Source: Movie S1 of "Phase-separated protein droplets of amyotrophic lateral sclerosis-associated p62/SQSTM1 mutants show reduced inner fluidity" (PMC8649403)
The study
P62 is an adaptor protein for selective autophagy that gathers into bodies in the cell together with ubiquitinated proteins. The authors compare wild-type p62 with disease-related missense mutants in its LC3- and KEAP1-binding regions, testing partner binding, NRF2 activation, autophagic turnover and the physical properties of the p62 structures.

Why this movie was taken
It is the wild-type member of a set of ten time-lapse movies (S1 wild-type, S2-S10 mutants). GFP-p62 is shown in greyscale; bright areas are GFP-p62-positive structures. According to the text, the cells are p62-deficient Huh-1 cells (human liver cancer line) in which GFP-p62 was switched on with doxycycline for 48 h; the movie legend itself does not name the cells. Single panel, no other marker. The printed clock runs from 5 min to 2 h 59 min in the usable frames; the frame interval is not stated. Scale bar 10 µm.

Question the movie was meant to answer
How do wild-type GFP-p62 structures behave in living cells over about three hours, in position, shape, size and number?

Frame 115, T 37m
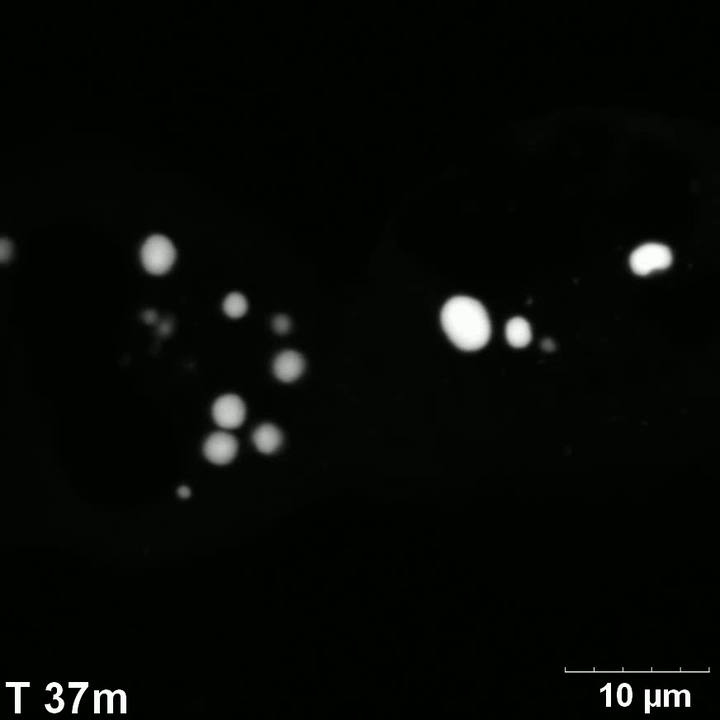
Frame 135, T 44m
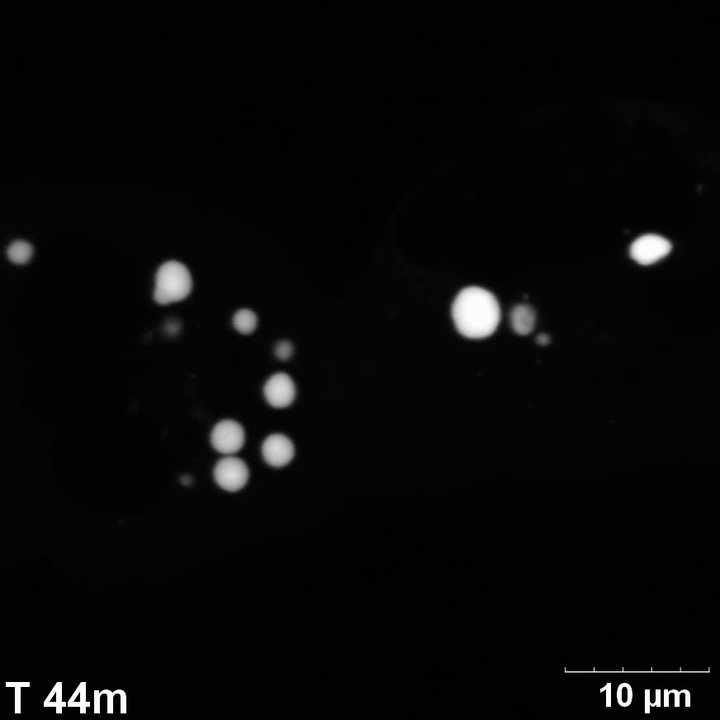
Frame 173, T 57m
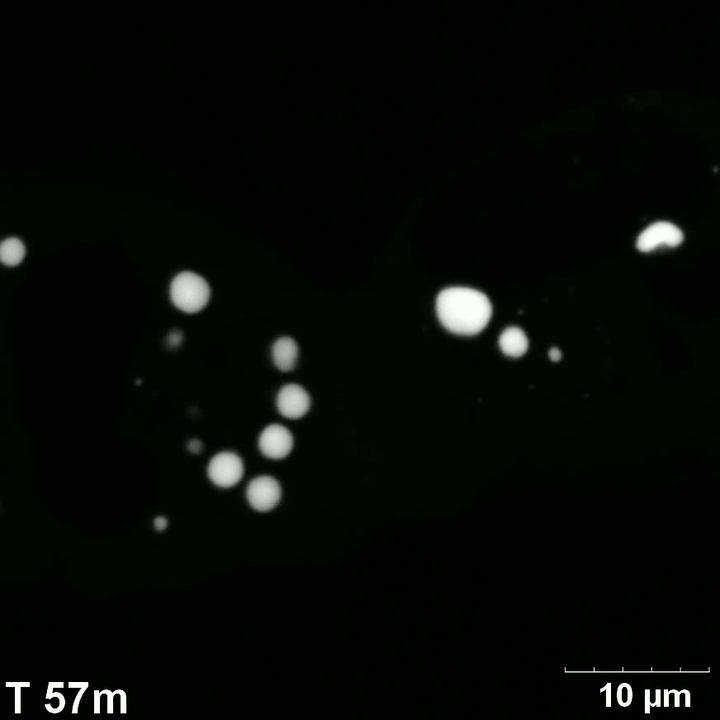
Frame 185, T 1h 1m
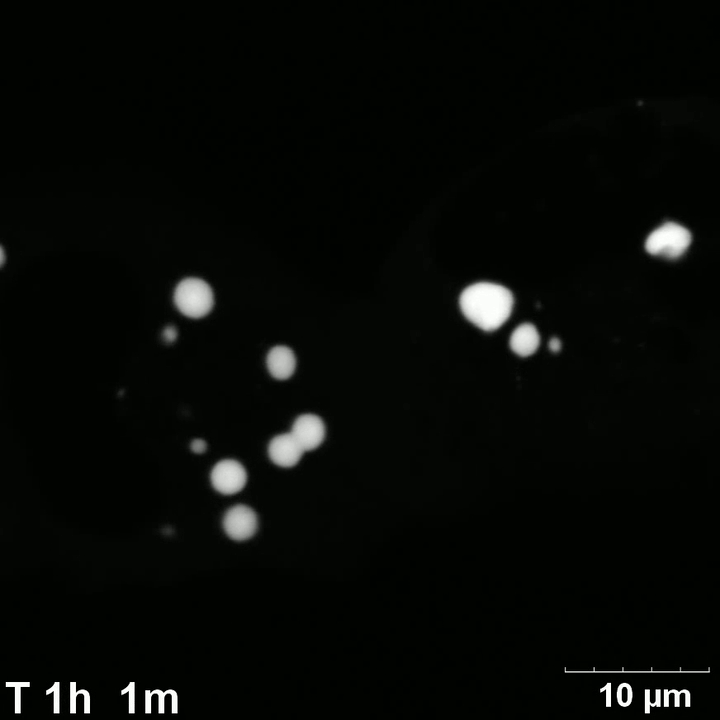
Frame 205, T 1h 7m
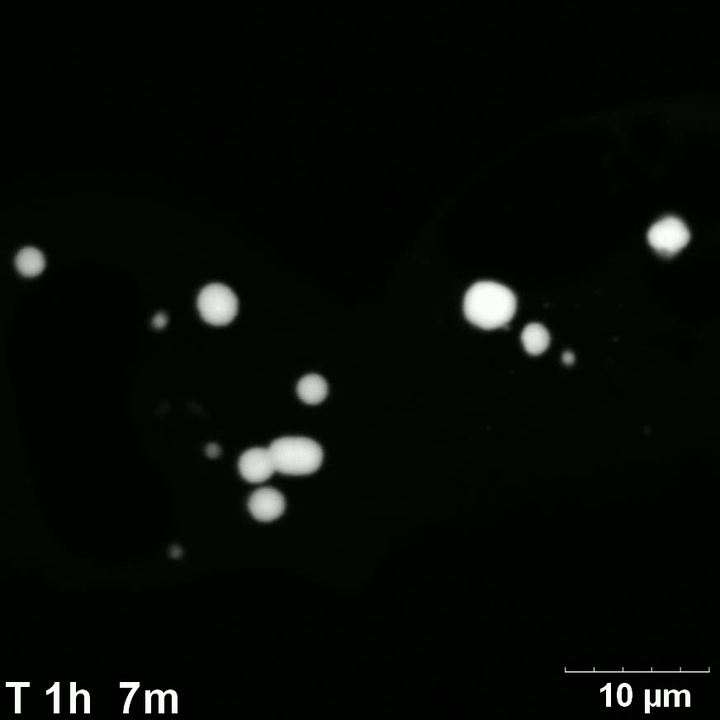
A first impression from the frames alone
Two p62 spheres touch, pivot, part and re-approach for about half an hour without fusing, while one of them then bridges to another body within minutes. Seen: from ~34 min to ~1h7m the two spheres repeatedly lie about one diameter apart, pivot around each other, separate (57 min, 1h1m) and come close again. Near 1h6m the upper one joins the newly fused rod and shows a neck within a minute or two; the lower one later joins the same mass. Both are therefore able to fuse, so a fixed surface state of either body does not explain the delay. Inference: bridge opening is a rare, encounter-dependent step, or the pair is held near contact by a tether or a thin layer such as membrane, ubiquitin-rich shell or bound adaptors. Established: simple droplets of low surface viscosity usually fuse soon after contact. A depth offset between the two could mimic contact.

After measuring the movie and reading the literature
Near-touching p62 droplets linger before merging
In one living cell, two p62 droplets stayed almost touching, on and off, for about half an hour without merging, although each later merged with another body; whether they were truly in contact or kept about 0.1 µm apart cannot be settled from this movie.

Two things could not be tested and limit everything below: there is no depth stack and no marker for membrane or filaments. And one test came out partly against my reading: a pair in S9 reached a contact-level brightness dip and then parted.

The events the first reader described are there. In one wild-type cell, two p62 droplets about 2.3 µm across come together near 34 min, turn about each other, part at 57 min and 1h1m, and return. They were close in 43 of 67 real frames, about 21 minutes, in bouts. The upper one then goes from a clear gap to a bridge with a neighbouring rod in about a minute. The lower one joins the same mass from about 1h18m. Both can merge.

Whether they touched is open. The brightness in the gap peaked at 0.58 of the weaker body. All 7 S1 pairs followed to merger with this measure passed 0.7 and did not part. Simulated in-focus contact gives 0.61-0.67. That favours a remaining gap of roughly 0.05-0.2 µm. The second measure, the half-maximum gap, disagrees at the closest frames: 0.14-0.20 µm is what true contact would give at the matching blur. And over S1, S9 and S10 only 8 of 9 pairs that passed 0.7 merged; the S9 exception sat at different depths and was partly saturated. One S1 merger was also slow, with minutes at 0.41-0.67 and then at 0.79-0.83.

The reading I keep, at about even odds, is that most of the delay is spent without full contact, and that merging is usually prompt once the gap closes. Crowding as the cause is inferred: neighbouring droplets also stay near and move together. A tether or interposed membrane is possible but untested, and a rare bridge-opening step at true contact is not excluded.

Lingering is not peculiar to this pair. It is seen in two pairs of the second S1 cell and in one chosen pair each of S2, S9 and S10, three of four movies opened. The S9 pair lacks p62's LC3-binding motif and lingers nearly three hours, a mild, single-pair argument against that motif being needed.

The source passages I read report only occasional fusion; Figs 6 and 7 plot shape, size, number and FRAP, and the supplement adds nothing on fusion. This is a real, well-timed but ordinary delay of unsettled cause.

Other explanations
1. True contact with a rare bridge-opening step or a thin surface layer (<50 nm), ~25%. For: half-maximum gaps at frames 140, 152, 164 and 200 match simulated contact; the S9 pair reached contact-level saddle and parted; R second-large lingered. Against: A-B dip below that of every S1 pair that merged.
2. Tether or interposed membrane/filament about 0.1 µm thick, ~15%. For: A-B radial spread levels off at 0.05 µm² while the pair rotates (A-C 0.14-0.21, C-D 0.8); correlation 0.61 after removing C/D motion. Against: pair selected for closeness; A-C, B-C and C-D also co-move (0.34, 0.31, 0.38 vs A-B 0.47); A-B opened to 0.94 µm. No marker, so untested.
3. Depth offset alone, ~10%. For: B dims at frames 112, 182, 191. Against: both bright and sharp in other close frames (e.g. 137-143).
4. Spacer that needs p62's own LC3-binding motif: the S9 motif mutant pair lingers longer, mildly against, n = 1 pair; NBR1 and TAX1BP1 in the bodies also bind LC3. Not separated.

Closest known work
Nearest opened: PMC8649403 (source, opened in passages) reports occasional fusion from this same movie. What is left over: one pair's dwell timed at about 21 min of near-contact in 33 min, with a gap estimate and comparison with 7 mergers.
Also opened by keyword: PMC13270050 (p62 body fluidity tuned by TBK1; passages returned hold no droplet-pair waiting times) and PMC11243323 (long coalescence times of interfacial liquids; physical analogue, not cells).
Not opened, abstract or title only: PMC8613291 (chromatin network retards nucleolar coalescence, simulation); PMC7946874 (limited fusion of repressor condensates because of DNA association); PMC11788481 (multidroplet states that do not coalesce); PMC7782522 (p62 bodies as low-liquidity gels on which autophagosomes form). These are leads. The search was limited to open papers, so absence of a p62 report is not shown.

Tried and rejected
- Saddle above 0.7 as a universal commitment point: 7 of 7 in S1, but the S9 pair breaks it (8 of 9 in all).
- A firm claim that A and B never touched: dropped, because the half-maximum gap allows contact in the closest frames.
- Depth overlap as sole cause: unlikely for close frames with both bodies bright.
- Duplicate frames: removed from counts.
- Motion correlation as proof of a tether: neighbours also correlate and the pair was selected.
- The additive-disc model over-predicts the A-B saddle (0.78 predicted, 0.60 seen at frame 164) but also C-D's before merging; not used to claim a gap.
- A check right-cell, left-small and C2 tracks used wrong seeds; discarded and rerun in a check. A-disc fits after frame 196 absorb the rod (rms about 30) and were not used except for B's distance with caution.
- Mutant against wild-type waiting times: not attempted; single hand-picked pairs.

